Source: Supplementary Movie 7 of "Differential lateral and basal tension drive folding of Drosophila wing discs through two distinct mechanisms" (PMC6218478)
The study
The authors culture wing imaginal discs from Drosophila larvae, film the hinge region live, and combine imaging, laser cuts and a 3D vertex model to study the mechanics of two neighbouring folds, hinge-hinge (H/H) and hinge-pouch (H/P).

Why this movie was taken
It follows F-actin and cell shape at the apical side of H/P fold cells. The disc expresses Utr-GFP (white), which labels F-actin; the listed genotype also carries Sqh-mCherry (myosin regulatory light chain), not shown here. No drug treatment is mentioned. Top panel (X-Y): apical view; by the methods, 3-6 apical slices projected. Bottom panel (Y-Z): cross-section, apical side up. The magenta arrow in each panel marks the H/P fold. The printed clock runs from 0 to 1320 s over 61 frames, about 22 s apart. Scale bar 10 µm.

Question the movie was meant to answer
How do apical F-actin signal and apical cell shape behave over time in H/P fold cells, and is there any relation between them?

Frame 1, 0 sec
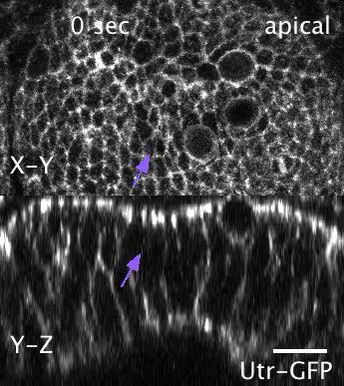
The wing disc is a pseudostratified epithelium: tall, thin cells joined near their apical ends by adherens junctions, with actomyosin along the apical, lateral and basal cortex. Because cortical tension on each face helps set cell shape, a fold could begin with apical constriction, basal relaxation or lateral shortening. Utr-GFP binds F-actin, so its signal reports how much filament lies at each cortex, though not tension directly. The movie asks whether apical F-actin in H/P fold cells rises and falls, and whether apical area changes with it.

At this moment the fold is at most shallow. In cross-section the apical surface dips slightly above the arrow, still wide open, and the basal surface arches up beneath it, so the cells there appear shorter than their neighbours. F-actin is densest in the apical band, probably at junctions and the apical cortex, while lateral membranes carry thinner, patchier signal. Face-on, the cells form a mesh of unequal apical outlines with uneven F-actin, and those near the arrow are not uniformly small. Three large, round profiles with an actin rim are probably mitotic cells, which round up apically in such epithelia; one sits at the apical surface in section, beside the dip. A single frame cannot show whether the unequal areas reflect pulsing or stable differences.

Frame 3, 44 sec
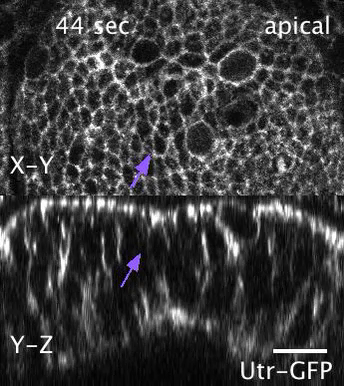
The H/P cells are remodelling their apical outlines within tens of seconds, but the fold has not deepened: the dip stays shallow and open and the basal arch keeps roughly its height. Near the arrow, a dark-centred cell looks somewhat wider than at 0 s, and farther along the tissue a larger cell clearly broadens, mostly in the last 22 s. Apical areas are therefore not all fixed, though expansion in these few cells is neither a cycle nor a coordinated constriction. A small shift in apical depth could also contribute, because the whole mesh looks sharper.

In section, separate apical F-actin spots at the dip give way to a broader patch beside the arrow, while lateral streaks come and go. Actin turnover is one explanation; cells moving through the thin section is another. Of the presumed mitotic cells, one narrows and another becomes oval with a fainter rim, which may mean cortical shape change, but no division is visible.

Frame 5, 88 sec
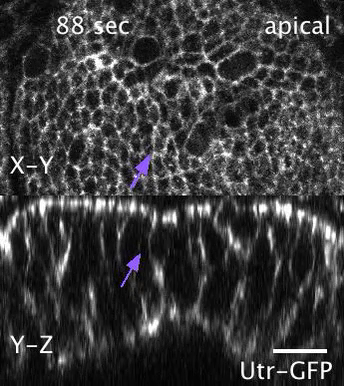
The H/P cells now give a first hint of reversal: the dark-centred outline beside the arrow, wide at 44 s, is lost by 66 s, and smaller profiles with more F-actin across their apices occupy its place at 88 s. This could be one contraction accompanied by apical actin assembly, but a changed apical depth could also shrink and fill an outline, and one episode does not establish pulsing.

In section, an apical patch at the dip gives way to a gap and then to a compact, slightly lower patch, with no clear deepening of the fold. Below it, a lateral streak strengthens over both steps, so F-actin may be accumulating on that membrane. Basal F-actin weakens at the arch's crown while its flank stays bright; local turnover or movement through the section could explain this.

The oval, faint-rimmed mitotic cell, which is the one cut by the section, lengthens at 66 s and resolves face-on into two dark profiles by 88 s, so it is dividing. The other two lengthen and narrow, which fits either mitotic elongation or squeezing by neighbours, and neither has a clear furrow.

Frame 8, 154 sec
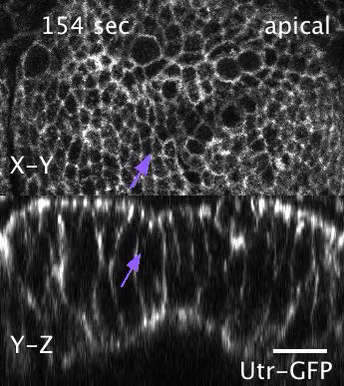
All three large mitotic cells are now dividing or divided, which settles their identity and shows that the elongation at 88 s was mitotic, not simply squeezing by neighbours. The cell cut by the section was already two profiles at 88 s and its daughters stay as a pair. The one roughly 10 µm from the H/P arrow has a waist by 110 s, and the third pinches clearly about one frame later. By 154 s both are pairs of rounded profiles with an F-actin-lined boundary between them. An actomyosin ring probably drives this furrowing; abscission cannot be judged here. Division is thus another source of rapid apical area change that must be kept apart from pulsing in interphase cells.

At the fold, the compact apical F-actin patch splits, then gives way to smaller spots around a narrow notch, about 3 µm below the neighbouring apices against 2 µm at 88 s. The compact lateral streak spreads along its membrane, which by 154 s carries F-actin as a thin line from notch to base. Lateral pulling could deepen the notch, but a membrane swinging into the section would look similar, and the basal arch does not rise. Cells near the arrow keep changing outline, but none completes a clear contraction-relaxation cycle.

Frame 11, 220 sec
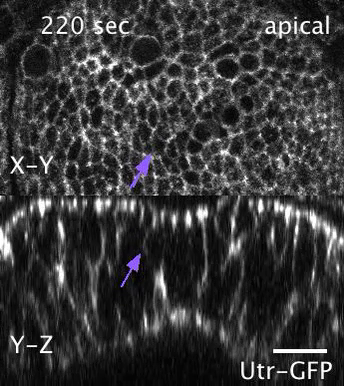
The H/P cells keep remodelling apically, but the clearest F-actin change is now on the lateral side, deep in the epithelium. Just above the basal arch, a pair of converging lateral membranes is visible by 176 s and carries a stronger, compact F-actin signal by 220 s. Local actin assembly could raise lateral contractility and shorten cells, but an oblique membrane or a nucleus-displaced cell entering the section would look similar. The arch does not clearly rise, so no shortening is demonstrated.

Apically, the narrow notch at 154 s becomes a broader, shallow basin lined by separate spots, probably junctions, without a deepening cleft. About 12 µm from the arrow, an F-actin-rich apical patch disperses as dark-centred outlines become clearer, consistent with medial actin loss and relaxation, though cell identity is uncertain.

The paired daughters remain round but their apical profiles shrink, probably as they begin to re-elongate. Two other large, round cells, presumably mitotic, have not divided.

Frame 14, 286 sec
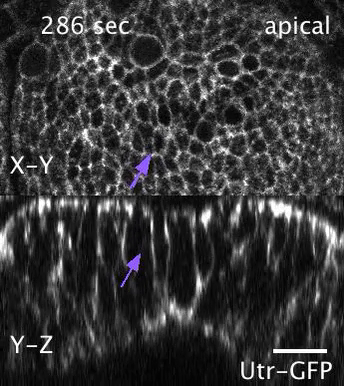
The H/P cells appear to go through a rise and fall of apical F-actin within about a minute. Separate spots in the basin merge into a nearly continuous apical band by 242 s, which breaks up by 264 s and is faint across its middle at 286 s. Face-on, two dark-centred oval profiles become distinct about 8 µm from the arrow by 286 s. The section runs through this row of cells: each oval lies over a gap in the apical band, and one gap is flanked by two F-actin-lined lateral membranes. Low apical actin and an open apex therefore coincide in the same cells, consistent with medial actin loss and relaxation, though which comes first cannot be told.

The deep lateral F-actin persists at 242 s, then loses its compact form as long lateral membranes become traceable almost to the basal arch. Actin may have dispersed, but membranes swinging into the section fit at least as well. Another lateral focus appears deep in the epithelium by 286 s. The apical surface between the traced membranes sits slightly deeper at 286 s, but neither the basin nor the arch shows lasting change, so these fluctuations have not yet produced net folding.

One daughter of the pair nearer the fold keeps narrowing apically while its sister stays round, suggesting unequal progress in re-elongation.

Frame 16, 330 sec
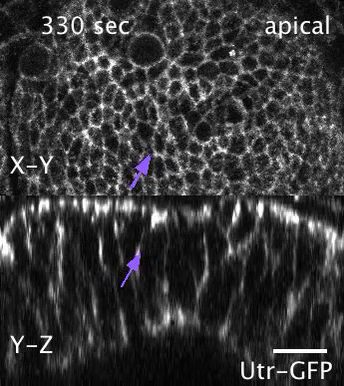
The H/P cells seem to swing back toward higher apical F-actin. In section, separate spots persist at 308 s, then a dense, compact patch forms beside the arrow by 330 s, slightly below the neighbouring apical band. Face-on, the two dark-centred ovals seen at 286 s are still recognisable at 308 s, but by 330 s smaller outlines with more apical F-actin occupy that region. The patch lies where the section had cut an open, actin-poor oval, so the same apex probably relaxed, then assembled actin and contracted within about 45 s. Other outlines near the arrow stay open. The basin and arch show no clear net change.

Deep in the epithelium, the lateral F-actin focus stretches along its membrane toward the basal side at 308 s and weakens by 330 s, so it too looks transient.

In the daughter pair nearer the fold, one cell loses its round outline for an angular one while its sister shrinks but stays round. The other two pairs also blend into the mesh, consistent with daughters regaining interphase shape.

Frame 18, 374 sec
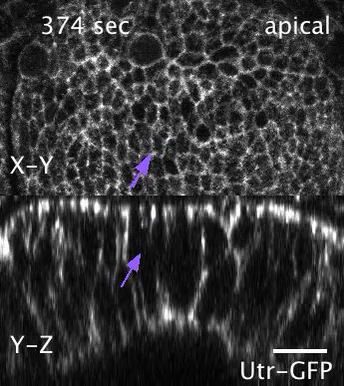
The H/P cells swing back toward low apical F-actin, so the apical signal has again risen and fallen within about a minute. The dense patch beside the fold persists at 352 s, though broader and less compact. By 374 s it gives way to separate, probably junctional spots, with a gap above the arrow. Face-on, a profile about 7 µm from the arrow darkens by 352 s and fills in by 374 s. Two dark-centred ovals also stand out about 8 µm away, near where a similar pair lay at 286 s. If these are the same cells, they relaxed, contracted and relaxed in roughly 90 s. Neighbours change out of step, which favours cell-by-cell pulsing over a depth shift alone.

The apical dip itself flattens, from well over 1 µm below the neighbouring apices at 330 s to about 0.4 µm at 374 s, so the fold is shallower than at any earlier time. Cells there have probably re-lengthened apically. Just beside the arrow, two near-parallel lateral membranes gain F-actin below the apical surface by 374 s, perhaps through assembly or alignment with the section, but no indentation follows and the basal arch does not clearly rise.

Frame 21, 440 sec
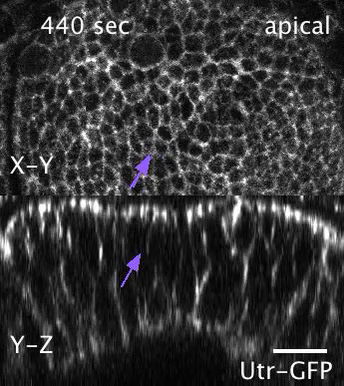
The H/P cells go through another apical F-actin rise and partial fall while the apical surface stays nearly level, about 0.5 µm below its neighbours, so accumulating apical actin does not by itself indent the tissue here. In section, a dense patch fills the gap beside the arrow by 396 s, shrinks to a compact pair of spots by 418 s, and is a row of smaller, spaced spots by 440 s. Repeated swings on a roughly one-minute scale favour transient actin assembly, although cells crossing the section could contribute.

Face-on, neighbours remain out of step: the two dark ovals seen at 374 s lose their clear centres, while a different dark-centred profile stands out about 5 µm from the arrow by 440 s. Another cell, about 10 µm away, gains signal across its apex without obviously shrinking, so actin and area need not change together at every moment.

The paired lateral streaks beside the arrow fade by 396 s and basal crown F-actin weakens over the interval, whereas one slanted lateral membrane keeps its signal throughout. Lateral actin is therefore not uniformly short-lived. The large round cell ahead of the fold has not divided.

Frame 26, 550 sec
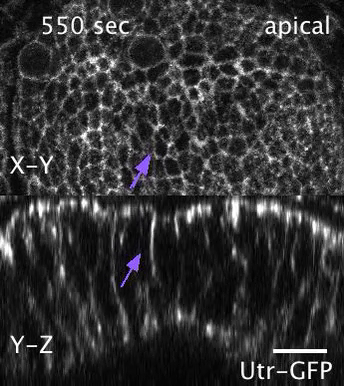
The H/P cells now show the clearest sign yet of lateral contraction, and it reverses. By 462 s one lateral membrane at the dip carries F-actin along almost its whole length, down to a bright basal focus. By 506 s the apical surface above it has sunk into a notch more than 3 µm below the neighbouring apices, while the peak of the basal arch rises by roughly 1 µm. Movement of both ends fits cell shortening, probably by lateral actomyosin pulling, although a neighbouring cell row entering the section could also contribute.

From 528 s the membrane loses F-actin from its deeper part, keeping only an apical stub by 550 s. A membrane closer to the arrow strengthens instead, as the notch becomes shallower and the crown flattens. Lateral actin may therefore pulse from cell to cell.

Apically, F-actin is sparse at the notch, arguing against strong apical constriction there. Face-on, open, dark-centred apices lie next to the bright lateral membrane, one at 462 s and another at 506 s, so lateral actin builds beside relaxed apices. Outlines blur around 484–506 s, and the depth shift limits area comparisons. Both large round cells remain undivided.

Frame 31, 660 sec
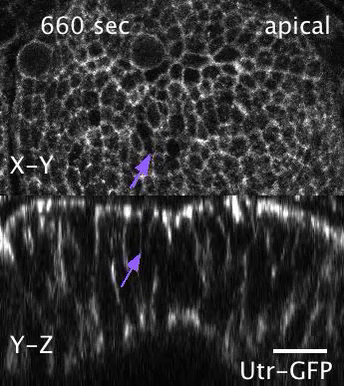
The H/P cells shift F-actin from the lateral side back to the apical side, though this may be different cells taking turns. The strong lateral membrane beside the arrow thins by 572 s and is lost by 594 s, when a dense, slightly sunken apical patch forms at the dip. That patch breaks into spots by 616 s, regroups by 638 s and stays dense at 660 s, with a short lateral extension.

Face-on, several dark-centred profiles 5–9 µm from the arrow stand out at 638 s, then partly fill in by 660 s while others nearer the arrow stay dark. The section crosses one of them at 638 s, where the apical band has a gap beside the F-actin patch, so neighbouring cells are in opposite states at the same moment. This fits unsynchronised relaxation and contraction.

Deep lateral streaks toward the basal flank build through 638 s and then weaken, while one mid-depth focus persists from 594 s. Crown F-actin condenses, then spreads into a flat band. The arch ends about where it began, so the exchange has produced no net folding. Both round cells remain undivided.

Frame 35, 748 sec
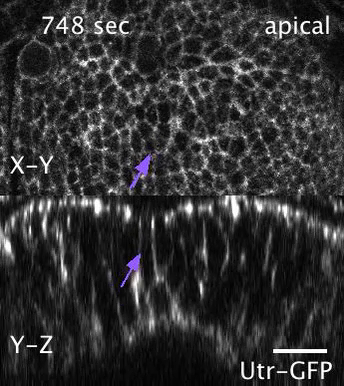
The H/P cells reverse the earlier exchange: apical F-actin falls as lateral F-actin builds. At the dip, apical spots merge by 682 s into a dense, slightly sunken patch that holds through 704 s, splits by 726 s and leaves a gap with faint spots by 748 s. Beneath the arrow, a lateral membrane appears as a long, thin line at 704 s, then concentrates F-actin at mid-depth over the next two frames. Actin may assemble there as apical actin disassembles, but the two signals are not clearly in one cell, and a membrane swinging into the section could look similar. The arch does not clearly rise, so no shortening follows yet.

Face-on, dark-centred profiles near the arrow stay open through 726 s, then shrink or fill in by 748 s, out of step with the sectioned patch, as expected if cells pulse independently.

The large round cell ahead of the fold lengthens and its rim fades, probably mitotic elongation, though no furrow is visible. The other stays round.

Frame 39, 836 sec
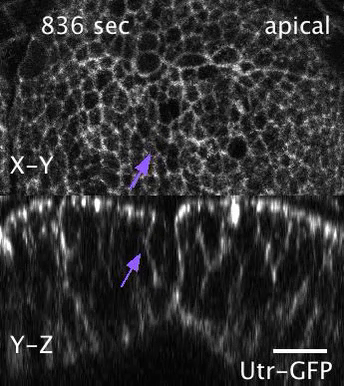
The H/P cells show the clearest pairing yet of apical relaxation with apical F-actin loss. At the dip, a small apical patch present at 770 s thins by 792 s, and a gap 3–4 µm wide separates the apical bands at 814 and 836 s. Face-on, a dark-centred cell ahead of the arrow becomes distinct at 792 s and broadens until it spans that gap. The section runs through it, so the open apex and the missing apical actin belong to the same place, probably one cell. Another cell, about 16 µm from the arrow, also rounds, widens and darkens.

Meanwhile F-actin becomes continuous along the lateral membrane flanking the gap, down to the basal crown, which rises by roughly 2 µm into a peak. This resembles the reversible shortening around 506 s and fits lateral contraction with a relaxed apex, although a membrane aligning with the section could contribute. The mid-depth streak from 748 s disperses.

The elongating round cell ahead of the fold divides: it is pinched into two by 770 s and has two rounded daughters with a boundary between them by 792 s. The other round cell lengthens without a visible furrow.

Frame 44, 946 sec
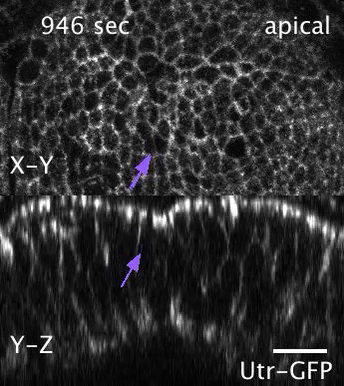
The H/P cells reach their greatest shortening of the movie so far at about 858–880 s, then reverse it. The crown climbs a little further, to about 2–3 µm above its level at 792 s, while the apical notch lies about 4 µm below the neighbouring apices; from 902 s the crown falls back and by 946 s it is flat. Cells probably re-lengthen after lateral relaxation, although membranes leaving the section could mimic this. The continuous lateral signal has already broken up by 858 s, leaving a basal focus; the opposite membrane strengthens briefly, then fades by 902 s. The deepest shape change thus follows the brightest lateral actin.

The open apical gap closes and refills meanwhile. It narrows to a notch by 880 s, with a dense patch on its side, and F-actin then extends across the dip, forming a broad, slightly sunken patch by 946 s. Face-on, the wide cell over the gap shrinks by 858 s, consistent with apical contraction as actin assembles, though others beside the arrow stay wide until about 924 s.

The cell about 16 µm away narrows slightly around 880 s, then widens again, supporting reversible apical pulsing outside the fold too. The remaining elongated mitotic cell divides, with two rounded daughters visible by about 880 s.

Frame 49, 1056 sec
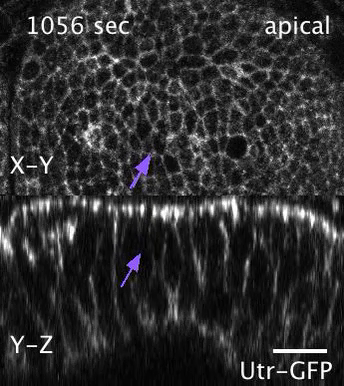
The H/P cells hold apical F-actin high at the dip for most of this interval, rather than losing it within a minute as before. The broad patch gathers into a compact, sunken one by 1012 s, spreads into a dense band by 1034 s and begins separating into spots at 1056 s. Meanwhile the dip becomes nearly level, so apical F-actin accumulation alone does not produce lasting indentation here. Successive cells assembling actin in turn could sustain the patch.

Lateral membranes become much easier to trace from 1012 s, and a pair converges on the crown by 1056 s. Because many appear together, alignment with the section is as likely as actin assembly. The crown does not clearly rise.

Face-on, the dark-centred cell beside the arrow shrinks by 990 s, while others open by 1056 s. A cell about 11 µm away contracts into an F-actin-rich apex that persists to 1056 s. The wide cell about 16 µm away partly fills at 1034 s, then reopens within 22 s, consistent with a brief medial actin pulse.

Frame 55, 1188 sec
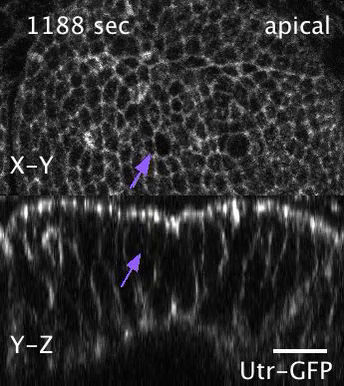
The H/P cells again build F-actin along their lateral sides as the apex sinks, but this time the dent outlasts the lateral signal. By 1078 s the level apical band opens, and the membrane beside the gap carries F-actin almost down to a basal focus. Face-on, a narrow, very dark apex lies next to this membrane through 1122 s and has filled by 1166 s, so lateral actin again builds beside a relaxed apex. The membrane's apical end is pulled into a notch by 1100 s, about 3 µm deep at 1122–1144 s, and a neighbouring membrane strengthens by 1122 s. Both then lose signal by 1144 s, yet an F-actin-rich apex stays sunken, widening into a shallower V roughly 2 µm deep at 1188 s. Lateral contraction probably starts the dent; apical actin or neighbours contracting in turn may hold it. The peak of the crown rises by only about 1 µm around 1122–1166 s, so shortening comes mainly from the apical end.

Face-on, one of two wide cells beside the arrow shrinks by 1188 s while the other stays open. The cell about 16 µm away keeps a steady, wide apex near 19 µm², and the F-actin-rich apex about 11 µm away stays bright, though less so than at 1056 s, so apical states here last minutes in some cells.

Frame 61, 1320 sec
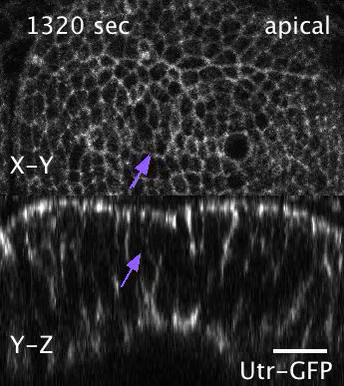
The H/P cells lose the V-shaped dent: its F-actin-rich apex narrows and splits by 1232 s, then sits only slightly below the neighbouring apices. The dent outlasted one lateral pulse but was not stabilised. A patch regroups there by 1320 s, as a neighbouring membrane strengthens along its upper half without a new notch.

Near the arrow, another lateral membrane carries F-actin almost from apex to base at 1276–1298 s, then loses its upper part, with no matching indentation. Lateral actin therefore does not always accompany shape change. Basally, F-actin builds into a cup 4–5 µm wide from 1254 s and persists, perhaps one cell's base and lower sides, but the crown does not clearly rise.

Face-on, the F-actin-rich apex about 11 µm away dims and a dark-centred outline opens there by 1320 s. The cell about 16 µm away empties and widens, from about 20 to 24 µm²; it has grown since 770 s rather than cycling, so it may be rounding up for mitosis, though this is a guess. The wide cell beside the arrow shrinks. Over 22 min, high medial F-actin often accompanies small apical area, but these pulses are unsynchronised and reversible, leaving little net folding.

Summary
The wing disc epithelium controls cell shape through cortical actomyosin on its apical, lateral and basal faces. The H/P cells repeatedly redistribute F-actin over 22 minutes without net folding: the shallow dip and basal arch at 0 s look similar at 1320 s. Between these times the dip deepens and recovers, from about 2 µm to nearly level (374–440 and 1034–1056 s) and to 3–4 µm (484–506, 836–902 and 1122–1144 s). Apical F-actin at the dip rises and falls, often within about a minute (242–286, 330–374, 396–440 s), though it stays high longer around 946–1056 s. Face-on, apices shrink and widen out of step with their neighbours. Lateral F-actin also builds and disperses. Near 462–506, 814–858 and 1078–1122 s, strong lateral signal beside an open apex accompanies apical sinking and a rise of the crown's peak by 1–3 µm, probably reflecting transient cell shortening. It recovers each time. Five rounded mitotic cells divide (three at 88–154 s, then about 770–792 and 880 s), causing separate apical area changes.

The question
Apical F-actin and apical area both fluctuate reversibly and asynchronously, and they are weakly, inversely related. The section runs through a row of cells visible face-on, so the two views can be matched: open, dark apices lie over gaps in the apical F-actin band at 286, 374, 462, 704 and 814–836 s, and dense patches form where apices have shrunk, as at 330 and 946 s. Among about 70 apices followed near the fold, medial F-actin and area have a median correlation of about −0.25, against zero for mismatched cells, strongest with no delay. Junctional signal blurring into small apices would exaggerate this. The relation is not strict, since one apex gains signal by 440 s without obviously shrinking. Apical F-actin at the dip varies about twice as much as elsewhere, but high apical F-actin does not deepen the dip. Cause is not tested. Overall signal falls by about a third, probably through bleaching, so early and late levels should not be compared directly.

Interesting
Apical and lateral F-actin at the dip alternate: their signals correlate at about −0.5 there, but near zero or inconsistently in other stretches of the section. Cells may shift actomyosin from apex to sides, so that a relaxed apex and contracting sides together shorten and indent the cell. I am moderately confident that they alternate; membranes entering the section when a wide cell fills it could contribute. In the paper's laser-cut movie (Supplementary Movie 9), a cut F-actin-rich H/P membrane retracts, consistent with lateral tension. No shortening is retained here, so a ratchet, if one exists, must act over longer times. Volumetric tracking with Sqh-mCherry would test this.

An F-actin-lined row of aligned junctions, running roughly across the fold axis, is clear from about 374 s, after the daughters of a cell dividing on it have shrunk, and lasts to 1320 s. It could be a supracellular tension cable at a compartment boundary, since bond tension is raised along the dorsoventral boundary of wing discs (PMC4995041). The alignment is fairly clear; its identity is a guess. A compartment marker and junctional ablation would test it.

Several mitoses occur close to the fold and the aligned row. Rounding and division could rearrange junctions or disturb neighbours' pulses. The divisions are clear, but any influence is speculative. Comparing neighbours' pulses before and after division, and in discs with mitosis acutely blocked, would test it.

